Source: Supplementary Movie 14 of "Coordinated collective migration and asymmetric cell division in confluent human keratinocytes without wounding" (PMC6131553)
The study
The authors grow HaCaT cells, a human epidermal keratinocyte line, as confluent flat sheets without a wound edge. They remove serum for 2 to 3 days, add it back, and study cell movement and cell division in the sheet, with untreated cultures for comparison.

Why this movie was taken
It is one of a pair (Movies 13 and 14) used to compare the orientation of cell divisions in untreated sheets and in sheets starved of serum and then re-stimulated. Which of the two conditions this file shows is not certain. The frames show one field: red appears to be mCherry-Histone H2B, which marks chromatin and so nuclei and mitotic chromosomes; grey is DIC (transmitted light), which shows cell outlines. The authors read division direction from the chromatin shape in early prophase. The printed clock runs from 0 to 439 min; its zero is the start of the movie, not necessarily of any treatment. Scale is not given.

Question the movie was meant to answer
How are the cell divisions oriented across the sheet, and how does this relate to any movement of the cells?

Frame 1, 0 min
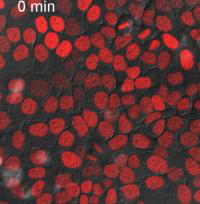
This is a confluent sheet of HaCaT keratinocytes, epidermal cells held to their neighbours by cadherin junctions and desmosomes and to the dish by integrins. With no free edge, a cell can move only if its neighbours move or rearrange too. In other epithelia, a dividing cell often aligns its spindle with its long axis or with junctional tension, through cortical LGN/NuMA and dynein pulling on astral microtubules. Coordinated migration that stretches or polarizes cells could therefore bias division direction, and the movie can test this by following motion and mitosis together.

The sheet is now crowded and cycling. H2B marks mostly smooth, oval interphase nuclei whose long axes point in varied directions, with no obvious shared alignment. Their differing brightness probably reflects mostly unequal reporter expression. A few cells are in mitosis: near the top, a compact chromatin bar in a rounded cell looks like a metaphase plate, and in the lower centre two thin parallel bars are separating anaphase chromatids. Two small, dense nuclei at upper right are probably new daughters. The anaphase axis and the line joining those daughters are nearly perpendicular, but two cases cannot establish random orientation. One frame cannot reveal movement, nor whether these cells were starved and re-fed.

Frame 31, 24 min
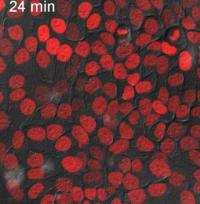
The cell cycle is moving fast while the sheet shifts around it. The cell under the authors' arrow at 4 min, probably their reading of its prophase division axis, has tangled prometaphase chromosomes by 9 min and a plate by 14 min. Microtubules have evidently captured and aligned its chromosomes. The plate rocks slightly but stays roughly perpendicular to the arrow, so the early reading holds so far. The older plate persists to about 21 min; by 24 min its chromatin has split into a sharp set and a fainter one on the opposite side of an elongating cell, so it is in anaphase with one set out of focus.

The anaphase bars have become two rounded nuclei, and the small dense pair has enlarged and dimmed, supporting its reading as new daughters decondensing their chromatin.

Many nuclei in the upper and central sheet move together by up to half a nuclear length, about 40° from the earlier lower-centre anaphase axis, while some others barely move. This unevenness argues against stage drift alone. The arrowed axis is also oblique to that motion, whereas the new anaphase lies roughly along it, so no rule is established yet.

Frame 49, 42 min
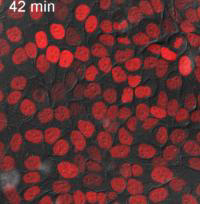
The upper mitotic cell, already in anaphase at 24 min, finishes separating its chromosomes. The second H2B set, faint and out of focus at first, sharpens beside its sister by about 33 min, and by 42 min the two lie roughly a nuclear length apart as compact masses in separate cells, consistent with anaphase B elongation followed by cytokinesis. The chromatids separate perpendicular to the plate, so its orientation predicted this division axis. The arrowed cell remains rounded with a plate, possibly awaiting checkpoint release, and is carried along with the sheet.

Much of the sheet keeps moving in a shared direction, many nuclei by a quarter to a third of their length, splaying apart in the lower sheet. This suggests coupling through junctions, with local differences in traction. The upper cell divided within about 15° of the drift its neighbours shared around anaphase, but those neighbours slow afterwards and some turn aside as the daughters spread. The arrowed spindle remains strongly oblique to the drift, so one aligned division does not yet show a rule.

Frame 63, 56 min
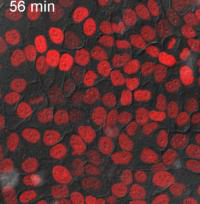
The arrowed cell passes its checkpoint and divides. Its single plate at 42 min becomes two H2B bars by 44, and by 47 they lie in what look like separate rounded halves, so anaphase B elongation and cytokinesis probably followed within minutes. The bars part across the plate, within about 10° of the arrow, supporting the early reading; the pair axis then tilts somewhat as the daughters settle. One daughter's chromatin rounds up and softens by 56 min, while its sister's remains a compact bar, perhaps seen edge-on or reforming its nucleus later. The upper division's daughters are already decondensing.

A dim H2B cell in the left-central sheet forms a plate by about 49 min. It predicts division roughly along the main drift, if it does not rotate.

The sheet still drifts the same way, fanning apart below. The completed division lies largely across it, about 80° from its neighbours' shared movement, so any coupling between movement and spindle orientation is not strict here.

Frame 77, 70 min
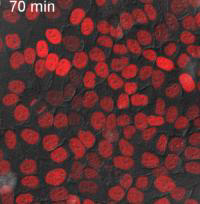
The dim left-central cell divides, but its spindle turns first. Its plate lies almost across the sheet's main drift until about 63 min, is visibly tilted by 65, begins to split at 68, and by 70 has become two separated, tilted H2B bars. Astral microtubules pulled by cortical dynein probably drove this turn, although rotation of the whole rounded cell could also explain it. My forecast of division along the drift therefore fails: the axis ends some 70–80° from the drift, largely across it. Neighbours on its two sides drift apart within about 10° of that axis, so local stretch may matter more than overall direction, though the elongating cell could itself be pushing them.

The arrowed cell's lagging daughter opens from a bar into an oval nucleus by about 63 min, consistent with chromatin decondensation. Both sisters are carried with the drift, which continues unevenly, and a large nucleus in the lower left rotates markedly, so interphase nuclear axes are not fixed either.

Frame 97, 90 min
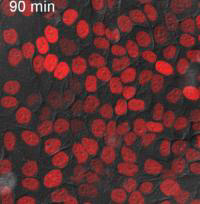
The left-central cell finishes mitosis and its daughters return towards interphase. Their H2B bars are still compact at about 73 min, blur by 77 and are dim, rounded nuclei by 90, consistent with chromatin decondensing as nuclear envelopes re-form. The pair remains oblique to the main drift, but the daughters move farther apart and their axis turns slightly towards it. Post-mitotic spreading and the pull of neighbours could both contribute, so the final daughter positions are a less direct record of spindle direction than the anaphase bars.

Cells through the centre and lower sheet keep drifting together, while several upper-left cells move the opposite way or sideways. The sheet is therefore shearing and opening locally, rather than flowing as one stream. A bright interphase nucleus at the right turns by tens of degrees as it travels, probably because its cell is reorienting or being deformed by neighbours. No new metaphase plate or anaphase is clear, so this interval adds motion but no fresh division axis.

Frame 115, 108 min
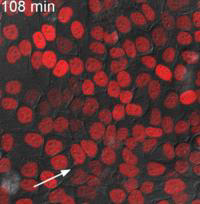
A large cell in the lower left is probably entering prophase, and its chromatin is reorienting as it does so. Its H2B-marked nucleus keeps its tilt until about 93 min, looks rounder between 96 and 99, and from 102 min is elongated nearly at right angles to where it began. Centrosomes and dynein at the nuclear envelope could be turning the nucleus, or condensing chromatin and a rounding cell could be reshaping it; these images cannot separate the two. No chromosomes or plate are resolved yet. The authors' arrow now crosses this long axis, apparently predicting division perpendicular to the chromatin's length.

Central cells continue along the main drift, while the bright upper-left group moves largely the opposite way or sideways and lower-right cells spread outward, so the sheet keeps shearing and stretching. The predicted axis lies more across than along the main drift, but the cell's near neighbours move little. The coming plate will test whether the prediction survives spindle rotation.

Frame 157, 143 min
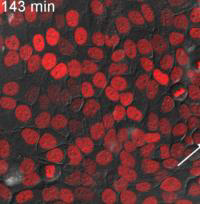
Two cells pass through early mitosis, and the lower-left one passes the test its arrow set. Its H2B chromatin is patchy and condensed at 109 min, a tangle at 116 and a plate by 123, consistent with microtubules capturing and aligning chromosomes after envelope breakdown. The plate holds its orientation through 137; by 143 it has thickened, probably marking anaphase onset, though two sets are not cleanly apart. It lies within about 20–30° of perpendicular to the arrow, so the early reading survives with little spindle rotation. Nearby cells move oblique to this division axis.

At the right, a bright nucleus condenses by about 123 min, shows scattered chromosomes at 130 and a plate by 137, within a visibly rounded cell. Its plate roughly parallels its earlier interphase nuclear axis, predicting division across that axis and broadly along this cell's own path, but neighbours move in mixed directions. The upper-left group and lower-left cells still move in opposing directions, so the sheet offers no single axis for spindles to follow.

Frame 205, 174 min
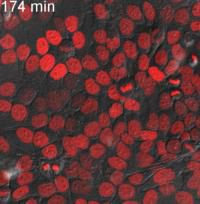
Mitosis clusters now, and spindles differ in how well they keep their early orientation. In the lower-left cell, two parallel H2B bars by 146 min confirm anaphase across its plate; the sets part until about 162, then come closer by 174, still compact, perhaps as the daughters respread. The rounded right-hand cell turns its plate by roughly 30–40° between 146 and 158 min, then separates chromatids across the new plate by 174. This corrects my 143-min forecast of its axis; cortical pulling on astral microtubules probably drove the turn.

At the right edge, the cell under the earlier arrow forms a plate roughly perpendicular to it, as predicted. A central cell goes from a prometaphase ring at 166 min to a plate by 174, and a dim upper-left cell forms a faint plate; both now predict axes about 35–40° off their arrows, unless they rotate.

Lower-left and central cells still move opposite to many upper cells, so shear persists without one shared division axis.

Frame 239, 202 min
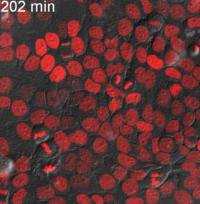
Mitoses keep clustering, and neighbouring spindles choose different axes. Two adjacent lower-left cells, given parallel arrows at 192 min, form plates by 202 that lie nearly at right angles to each other. The lower one predicts division along its arrow, the upper one largely across it. A shared local cue therefore has not aligned them, though either spindle may still turn.

The central plate turns 20–30° from its 174-min angle and splits by 196 within a few degrees of its prophase arrow, so rotation restored the early reading instead of breaking it. In other human cells, LGN-dependent cortical pulling rotates metaphase spindles in this way (PMC7521479). The right-edge cell divides by about 181 min, also close to its arrow. The dim upper-left plate holds steady and splits by 202, about 40° off its arrow. The right-hand daughters decondense quickly and move apart.

The lower-left cell fails to leave mitosis: its separated H2B sets, farthest apart at 162 min, touch by about 185 and become one condensed, ragged mass. Furrow regression, abnormal segregation or cell collapse could explain it.

Much of the lower and right-hand sheet now drifts back, opposite to its first 90 min, while the upper-left group moves little.

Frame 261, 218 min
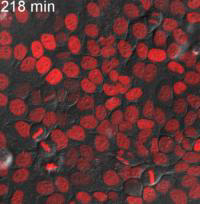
Spindles keep settling into individual orientations while the sheet shears around them. In the paired lower-left cells, both plates survive to 218 min; the upper one rocks and ends about 20° from its start, yet they remain nearly at right angles. This makes unfinished alignment at 202 min a less likely explanation for their disagreement. Opposing pulls from cortical dynein could cause the rocking.

At the lower right, ragged prometaphase chromosomes gather into a plate by 206–209 min. A dim upper-right cell keeps its plate steady, then separates two sets across it by 218. The central and upper-left daughters decondense into rounded nuclei.

Nearby, one nucleus abruptly becomes scattered chromatin between 215 and 218 min, probably envelope breakdown. The newly arrowed cell beside it rounds while its H2B signal dims, perhaps because its chromatin leaves focus; its division axis is still untested.

Most cells continue the return drift, opposite to the first 90 min, while the upper-left group slides sideways, and a bright upper-right interphase nucleus turns by about 30°, consistent with local shear reorienting cells.

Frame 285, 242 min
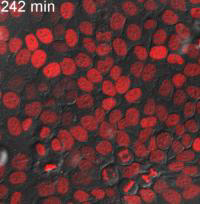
Spindle orientation and final daughter position come apart in the lower-left neighbours. The lower cell enters anaphase by 226 min along its arrow, and the upper by 230, about 70° from its own; their axes differ by nearly 70°, but by 242 the daughter pairs lie only about 40–45° apart. Respreading, mutual crowding or pulling neighbours could swing the pairs towards a common direction. Dim left-central daughters separate by 234, across their plate.

Toward the lower right, the rounded cell's H2B returns by 222, supporting a focus change; its plate forms by 230, then turns roughly 30–40°. The cell that lost its envelope forms a plate by about 225, which tilts by 40–50° before 234 and opens into a ring at 242, probably its two chromatid sets just splitting apart. The nearby older plate tilts and stretches into two ragged, still-joined masses from about 238, probably an untidy anaphase, while another rounded cell shows scattered chromosomes at 242.

The lower-left ragged mass remains condensed after its failed exit from anaphase, so arrest or death is likely. Upper-left cells keep drifting together while the lower sheet moves unevenly.

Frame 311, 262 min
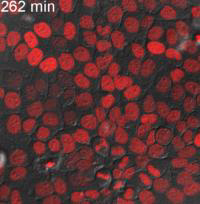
Three neighbouring cells toward the lower right now divide in quick succession. The ring-like chromatin is two well-separated H2B bars by 244–246 min, confirming that its plate was splitting. The ragged masses resolve into two sets in the same few minutes, confirming anaphase, and the cell that turned its plate splits across its new angle by 251. That last division lies about 80° from the arrow drawn at 215 min, so its prophase reading fails. Two of the three axes are within about 20° of each other, while the third lies nearly at right angles to them, so proximity and near-synchrony again do not impose one direction. All three pairs remain separate, and their chromatin is softening by 262.

The scattered chromosomes in the adjacent rounded cell gather into a plate by 251–255 but have not separated, so its checkpoint is probably unsatisfied. Just above, the cell crossed by the 258-min arrow rounds and its chromatin breaks up by 262, probably envelope breakdown; its axis is untested.

The lower-left condensed mass shrinks, favouring death over arrest. Upper cells keep drifting together, while lower cells move less and in mixed directions.

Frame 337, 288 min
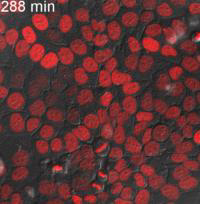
The lower-right mitotic cell now satisfies its checkpoint and divides, while its neighbour above remains in metaphase. The dividing cell's H2B plate rocks somewhat through 282 min, splits as a ring by 284, and by 288 is two bars well apart, so chromatid separation took only minutes after a wait of about half an hour. The upper cell, arrowed at 258 min, gathers its scattered chromosomes into a plate by 271 min, then turns it by roughly 30°, probably through cortical dynein pulling on astral microtubules. The turn brings the predicted axis close to the arrow, and about 60° from the neighbour's division axis.

Cells on the left and right of these two converge on them, some by up to half a nuclear length. The completed division runs largely across that convergence, so local squeezing could have guided it, but the upper spindle is more oblique.

Daughters from the earlier trio now have rounded, softer interphase-like nuclei. The lower-left mass stays compact, consistent with death. Upper cells continue drifting together.

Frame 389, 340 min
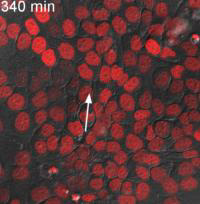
The last metaphase cell in the lower-central sheet divides, and a neighbour now prepares to follow. Its H2B plate holds through 297 min and is two bars by about 300, parting across it almost exactly along the 258-min arrow. The spindle's earlier turn therefore moved it onto the prophase axis, not away from it. By 340 both daughters have rounded, interphase-like nuclei, as do those of the division just below. The pair's axis tilts as the daughters respread and drift.

Just above, the newly arrowed cell rounds up with a sharp outline by 340 min, probably in prophase as cortical actomyosin stiffens. Its arrow follows the slightly elongated cell outline and roughly parallels the upper-left group's movement, so this spindle could test alignment with flow.

That group advances about half a nuclear length, while lower cells move in mixed directions. One of its bright nuclei turns nearly a right angle, mostly after 323 min, so shear or crowding probably reorients even interphase cells quickly.

The lower-left mass becomes a small fragment, supporting death; another compact, refractile nucleus at the lower edge may also be dying.

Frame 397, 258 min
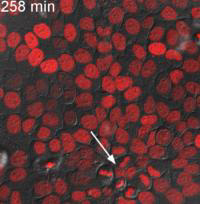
The sheet has not reversed: the printed clock steps back to 258 min and stays there, because the single arrowed image from that time is shown again unchanged. It adds no new division. Its arrowed cell had already divided by about 300 min, so this repeat may be an editing slip.

The revisit does let the two times be compared. From 258 to 340 min, the bright upper-left cells advance together by roughly two-thirds to a full nuclear length, and many central cells move a similar way by about half. Cells at the lower left barely shift or move sideways, so the sheet between them must stretch and rearrange, probably through junction remodelling. The lowest bright nucleus also turns by nearly a right angle.

The cell arrowed at 340 min can be followed back to a large, flat interphase cell seen here, consistent with late G2. Its nucleus is nearly round, slightly longer across the later arrow, so interphase nuclear shape alone would be a poor guide to that predicted axis.

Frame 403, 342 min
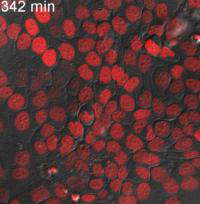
The replay ends and the clock resumes at 341 min, so only about two minutes of new biology separate this frame from 340 min, and the sheet barely moves in that time. The newly rounded cell above the lower-central divisions is still before metaphase: its H2B remains a single, notched mass pressed toward one side of the cell, with clear cytoplasm opposite. Centrosomes indenting a prophase nucleus, or chromosomes beginning to rearrange after envelope breakdown, could produce that notch, but neither is resolved. No plate exists, so its arrow is still untested.

Rounding alone is weak evidence for mitosis: a sharply outlined cell toward the right looks rounded at both 258 and 342 min, yet its nucleus stays dim and granular with no plate in either. It may be loosely attached or beginning to stratify.

Since 258 min, a bright upper-right interphase nucleus has turned by roughly 40–50° and its neighbour has become irregular, probably through crowding or damage.

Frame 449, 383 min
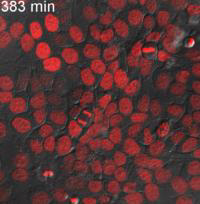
The cell arrowed at 340 min completes chromosome segregation, but its spindle leaves the predicted axis first. Its H2B scatters at 344–346 min and forms a clear plate by 352, perpendicular to the arrow. That plate then turns by about 40° by 363, rocks, and splits by 381–383, so the division runs 30–35° off the arrow. Cortical pulling on astral microtubules probably drove the turn. The axis lies largely across the upper-left group's movement, but nearer neighbours move little and in mixed directions, some roughly along it, so a local influence is not excluded.

The bright upper-right nucleus I attributed to crowding was approaching mitosis: its cell rounds with a tilted plate by 352 min, which turns roughly 30–40° by about 371 and stays there through 383, still unseparated. This plate predicts division 40–50° off the 343-min arrow.

The rounded right-hand cell I doubted now shows brighter H2B clumped around a hollow centre from about 368 min. That could be prophase condensation, but chromatin collapsing against the envelope in a dying cell would look similar. An upper-left interphase nucleus swings back and forth, showing how readily interphase nuclear axes change.

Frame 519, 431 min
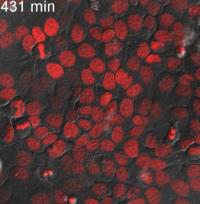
A bright cell in the upper-left drifting group enters mitosis and passes its early test. Its H2B chromatin is tangled at 424 min and a plate by 428–431, roughly perpendicular to the 417-min arrow. The predicted axis lies largely across its neighbours' current drift, so the prophase reading holds without alignment to flow.

The upper-right plate is two bars by about 385 min, separated across its settled angle some 50° from its arrow. The central daughter pair swings about 30° within minutes of separation, back towards its original arrow, so final positions can hide the anaphase axis.

At the left, a nucleus becomes a prometaphase tangle by 395 min and a plate by about 405, which turns roughly 40° by 411 and then rocks, unseparated and far off its arrow. The cell at the right edge, arrowed at 390 min, gathers its chromosomes into a plate by about 399 and holds it for half an hour, predicting division about 40° off the arrow. The left cell's upper neighbour, arrowed at 429 min, begins breaking up its chromatin by 431.

The rounded right-hand cell shrinks its chromatin into a small, smooth, dense mass in an angular outline, suggesting pyknosis more than a plate. The lower-left remnant is now small beads, consistent with apoptotic fragmentation.

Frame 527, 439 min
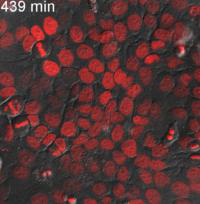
The cell at the right edge enters anaphase after some half an hour in metaphase: its thick H2B plate at 431 min becomes two parallel bars by 432–434, which part further by 439, about 50° off its 390-min arrow. The left-central upper cell is still in prometaphase, its chromatin passing from an arc through scattered clumps to an oblique, incomplete plate with stray chromosomes, as microtubules probably capture and align them. Its lower neighbour's plate barely turns and stays unseparated after some 30 minutes. The upper-left plate tilts about 10–15°. Another lower-left nucleus turns ragged and clumped, probably entering mitosis.

The right-hand cell's dense chromatin is now two smooth, round masses in an angular cell, so apoptotic nuclear fragmentation fits better than anaphase.

Upper-left cells still drift slightly together. Across the movie, plates often rotate and neighbouring axes disagree: 19 measurable anaphases average about 42° from their neighbours' movement, close to the 45° expected by chance. Flow therefore sets no strict division direction here, though a weak bias would need more divisions.

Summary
The HaCaT sheet is confluent, so each cell moves only with or past its neighbours, while dividing cells round up and set their spindles individually. Over 0–90 min most nuclei drift together by about one and a half nuclear lengths. The drift then breaks up, much of the sheet moves back between about 143 and 340 min, and it turns again afterwards. Neighbouring regions move by different amounts, so the sheet shears rather than flowing steadily, although some shared stage drift cannot be excluded.

Divisions are few at first, then cluster from about 144 to 300 min and appear again at 381–439 min. H2B shows chromosomes tangling, aligning into a plate and separating across it; the first arrowed cell does this in about 40 min (4–44 min). Anaphase takes only minutes once the plate splits, consistent with checkpoint release. Several plates turn by 30–40° first, probably through dynein pulling on astral microtubules. Most daughters decondense and rejoin the sheet; a few cells probably die.

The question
Division axes vary across the sheet. In 19 measurable anaphases they spread widely, with no clear common direction, and average about 42° from their neighbours' movement, close to the 45° expected by chance. The division at 24 min runs along the local drift, those at 44 and 70 min largely across it. Two neighbours at 226–230 min divide nearly 70° apart, and one of the lower-right trio at 239–251 min lies nearly at right angles to the others.

The movie argues against strict alignment with flow; a weak bias would need many more cells. In the companion Movie 13, nearly all nuclei travel one way for about four nuclear lengths in 188 min. The modest, reversing movement here therefore suits the untreated sheet, in line with the limited motion reported for confluent HaCaT sheets kept in serum (PMC9371707), but the label remains an inference.

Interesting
1. Prophase direction is a partial guide. Of 12 arrowed cells that divide, about half split within 30° of the arrow (for example 44, 196, 226 and 300 min), while others miss by 30–80° (230, 251, 381, 385 min). Spindle rotation can restore the predicted axis (174–196, 271–300 min) or abandon it (352–381 min), and daughter pairs swing again after anaphase. LGN-dependent cortical forces rotate spindles in other human cells (PMC7521479); whole-cell rotation is also possible here. I am fairly sure of the turning, not its cause. Label spindle poles and cortex, and inhibit dynein or NuMA.

2. One lower-left cell seems to die after mitosis goes wrong. Its two H2B sets part until 162 min, fall back together by about 185 min, and end as beads by 439 min. Failed mitotic exit followed by apoptosis is plausible; death is likely, the route uncertain. Add a caspase reporter and a membrane marker, with focal stacks.

3. Neighbours divide close together in time (226–230, 239–251 min) without sharing an axis. Common ancestry or local stretch could synchronise entry; chance remains possible, so confidence is low. Track lineages with a FUCCI reporter and compare the timing with shuffled positions.

